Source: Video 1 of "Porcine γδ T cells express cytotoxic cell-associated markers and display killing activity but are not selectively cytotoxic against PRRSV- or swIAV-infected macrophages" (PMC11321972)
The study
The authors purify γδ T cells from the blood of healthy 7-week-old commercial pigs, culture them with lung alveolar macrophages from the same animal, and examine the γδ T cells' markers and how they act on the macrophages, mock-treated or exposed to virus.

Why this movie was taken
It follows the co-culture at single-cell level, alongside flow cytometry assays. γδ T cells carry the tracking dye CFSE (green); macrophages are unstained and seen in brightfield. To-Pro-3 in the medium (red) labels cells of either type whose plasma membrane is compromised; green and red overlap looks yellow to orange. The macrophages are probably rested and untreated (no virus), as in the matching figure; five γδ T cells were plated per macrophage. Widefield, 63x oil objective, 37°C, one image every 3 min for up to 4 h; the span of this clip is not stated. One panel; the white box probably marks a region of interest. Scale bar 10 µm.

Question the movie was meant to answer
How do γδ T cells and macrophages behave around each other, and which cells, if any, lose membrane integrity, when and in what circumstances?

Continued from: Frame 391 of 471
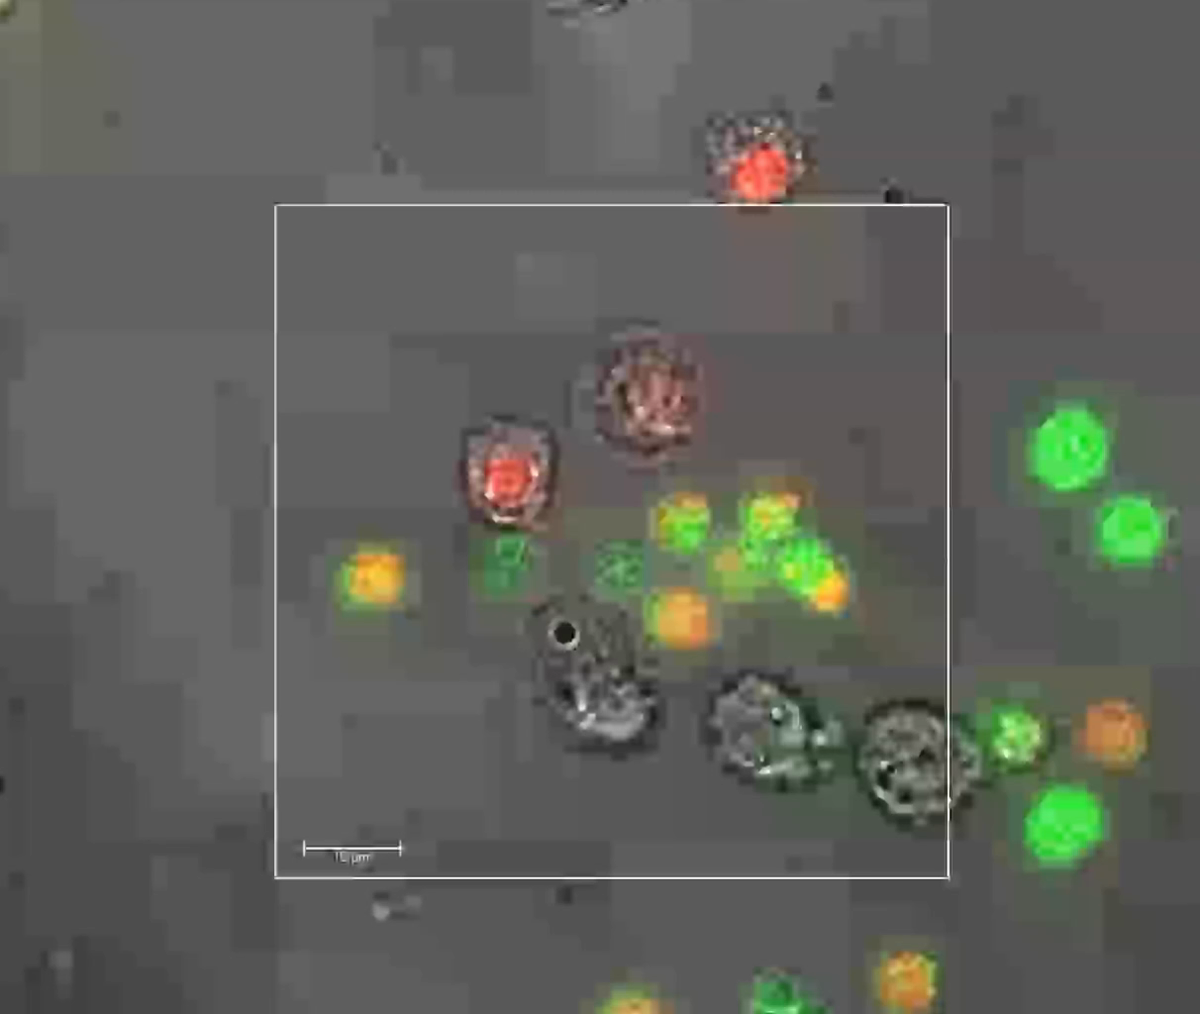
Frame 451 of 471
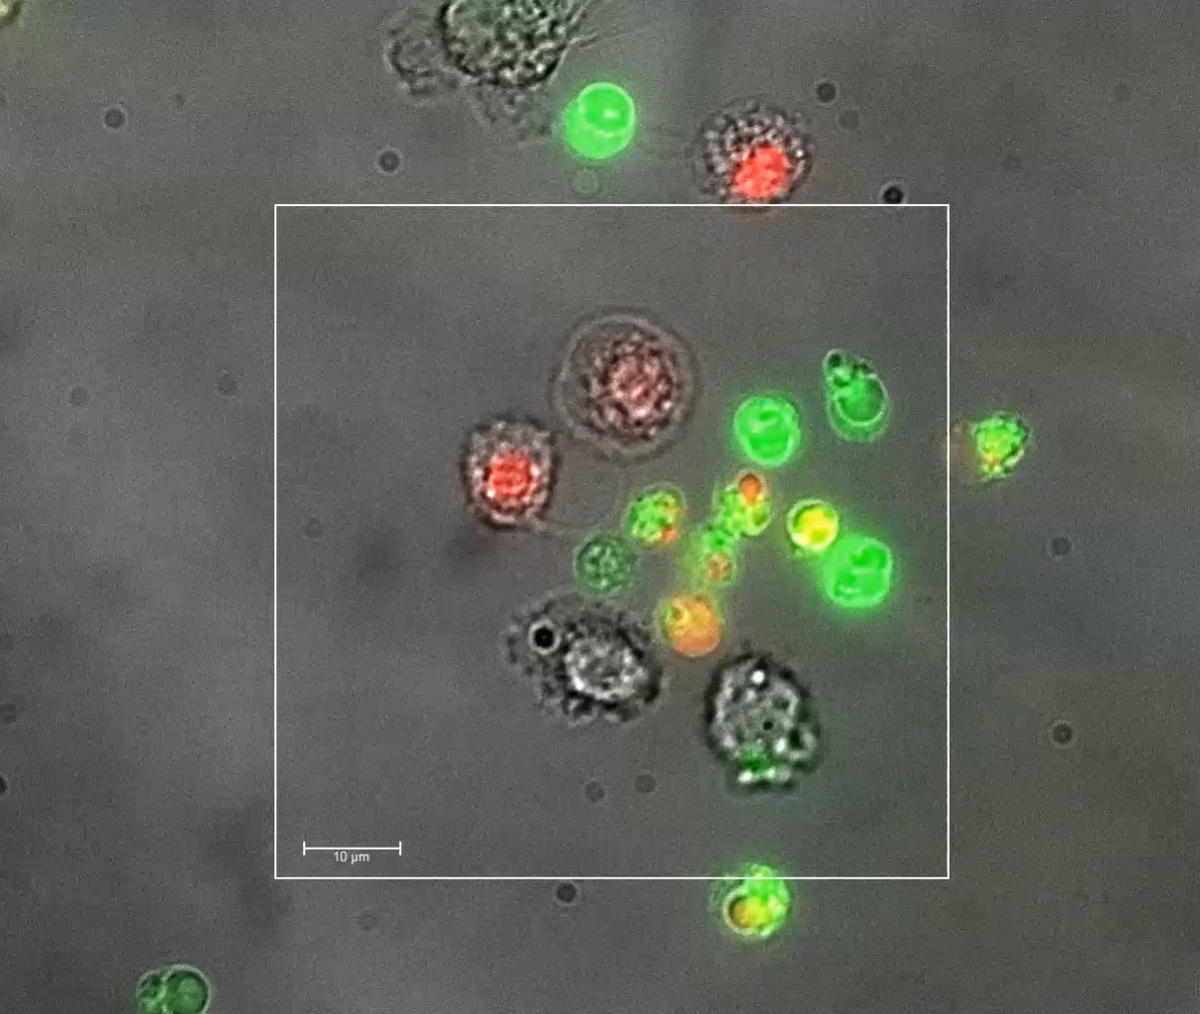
The macrophage at the upper edge advances back into the field, roughly 10 µm over four or five successive images, putting out a granular lobe and fine radial processes. This gradual return fits active spreading better than the abrupt drift of loose cells. A bright γδ T cell stays beside it for three images, and both exclude To-Pro-3.

The newcomer macrophage and its T cell are gone by the first new image, so their stop beside the lower-right macrophage was brief. That macrophage's CFSE beads swing around its margin and end below it, again favouring tethering. The spread macrophage regathers its contents inside a ragged lamella.

The bilobed T cell with the large smooth compartment leaves the dead left macrophage, passing beneath it and then down and to the left, more than 50 µm in total. It is still bilobed and dye-free after well over an hour and a half beside that macrophage, so it outlasted its neighbour without its own membrane failing. A rounder, granular T cell that also bordered the bulge stays behind, equally dye-free. An intact T cell settles beside a To-Pro-3-positive pair for about four images without admitting dye. No tracked macrophage newly admits To-Pro-3.

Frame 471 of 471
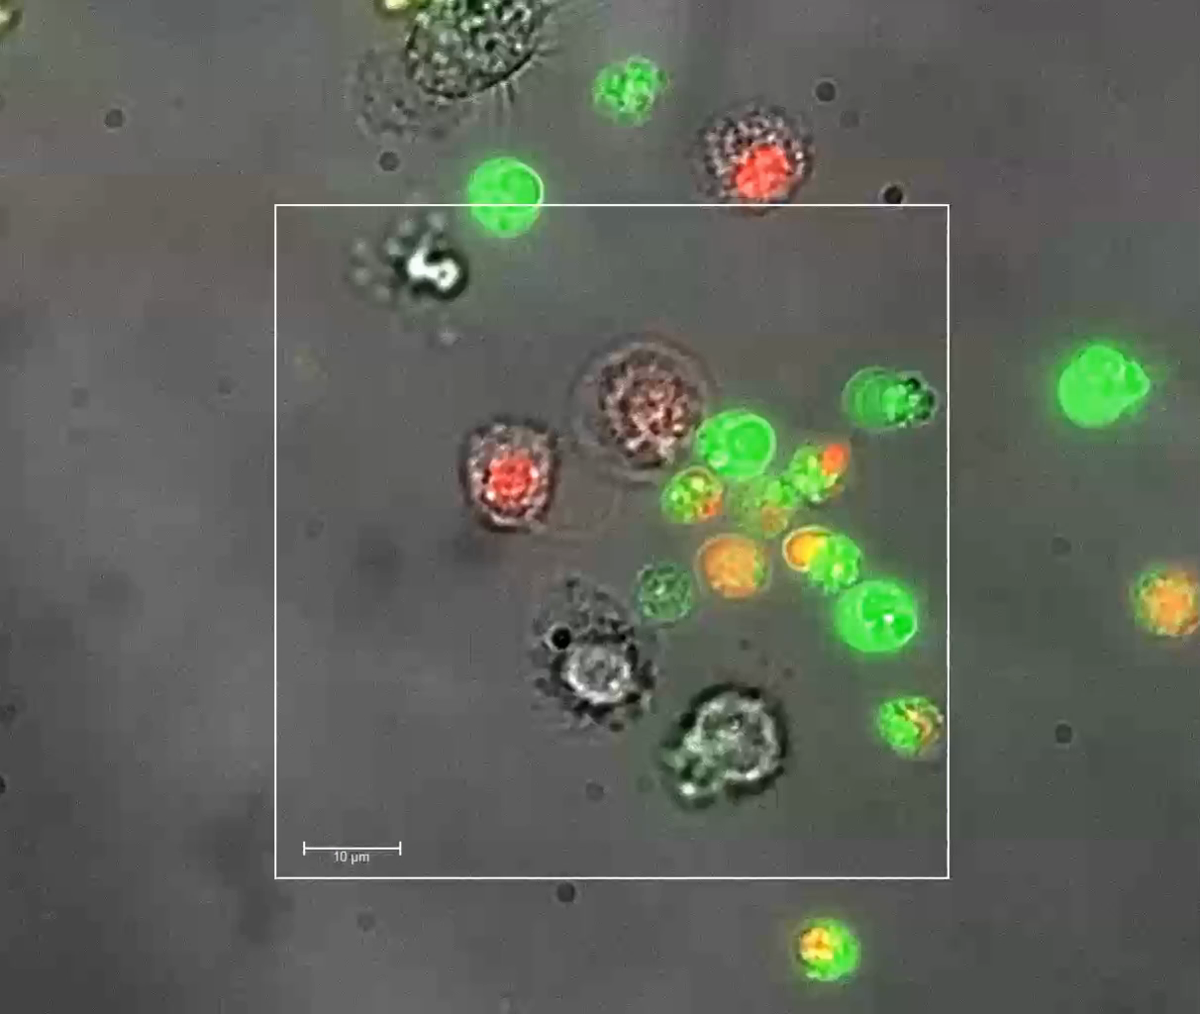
The γδ T cell group shifts 4-7 µm and packs against the faintly To-Pro-3-labelled macrophage, which itself moves about 3 µm toward them. Dead T cells move along, so passive displacement fits better than attack. An intact T cell abuts this macrophage in both new images without admitting dye, and the macrophage's faint signal, present from the start, does not rise.

The lower-right macrophage turns again: its beaded lobe swings to its lower left, with CFSE now barely visible, through defocus or loss. Like the spread macrophage, it ends To-Pro-3-negative. The upper-edge macrophage draws back a few micrometres, and its T cell companion separates, both dye-free. A refractile, blebbed, CFSE-free body, perhaps a dying macrophage, appears nearby, still excluding dye.

Over the clip, only the left central macrophage visibly lost membrane integrity, after prolonged T cell proximity. Other macrophages tolerated contact, and many T cells arrived already damaged, so one death cannot establish killing.

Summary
Γδ T cells and alveolar macrophages meet repeatedly here, but many cells are loose. Dead and living T cells travel together, up to about 60 µm in 9 min, so drift probably causes much of the contact. By frame 1 several T cells and two macrophages already carry To-Pro-3. By frame 100 (probably about 30 min, at ten frames per 3-min image), T cells have gathered around the central macrophages. The left central macrophage then dies in stages. It blebs from about frame 121 (36 min) and contracts without dye, admits To-Pro-3 from frame 161 (48 min) as a pale bulge forms, and keeps brightening for about 30 min, levelling off near frame 261. The bulge reaches about 7 µm by frame 200 and 8 µm by frame 241, then persists faintly to the end (probably about 2 h 20 min), consistent with secondary necrosis or another lytic death. The spread macrophage keeps remodelling its lamella, and the lower-right one keeps a beaded CFSE-bearing partner that turns with it. Both still exclude the dye at frame 471.

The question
The movie answers partly. T cells cluster, touch and part from macrophages, but directed crawling is not demonstrated. Only one tracked macrophage visibly loses membrane integrity: the left central one, after intact T cells had lain against or near it since about frame 71, some 15 min before it blebbed. Of these, a ring-like T cell turned ragged after frame 201 and left by frame 241, a bilobed one left after frame 391, and a granular one stayed; none admitted dye while in view. The spread and lower-right macrophages stay intact, and the faintly labelled one does not brighten despite T-cell contact. Many T cells are To-Pro-3-positive, but most arrive that way, and no identifiable T cell is securely seen admitting dye. The sequence is compatible with T cell killing, but one death without macrophage-only or T-cell-only controls cannot establish it. In young pigs a perforin-negative, CD2-negative subset prevails among γδ T cells (PMC6421308), so perforin killing should not be assumed.

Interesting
1. The dying macrophage blebs, then balloons toward its T-cell-facing side. In other macrophages driven into apoptosis, blebbing progresses to ballooning through gasdermin E (DFNA5; PMC5216131); local membrane damage or pyroptosis could also do it. The order is clear, the mechanism uncertain. Test macrophages alone, and co-cultures with perforin blocked by concanamycin A, or with caspase-3, caspase-1 or gasdermins inhibited.

2. Lobed T cells, some with large smooth compartments, exclude To-Pro-3 for long periods; one bilobed cell did so for probably more than 1.5 h. They could be early apoptotic, or blebbing reversibly. Confidence is good for that cell, lower for others, whose identities are hard to follow. Image annexin V and a caspase-3/7 reporter in the same cells, with and without macrophages.

3. The lower-right macrophage carries its CFSE-bearing partner throughout without clear enclosure. This could be stalled efferocytosis, or adhesion to a blebbing T cell. Attachment is likely, uptake unresolved; the final dimming may be defocus. Confocal stacks with a macrophage membrane dye and pHrodo-labelled T cells would distinguish surface from acidified phagosome, and blocking phosphatidylserine would test apoptotic-cell recognition.

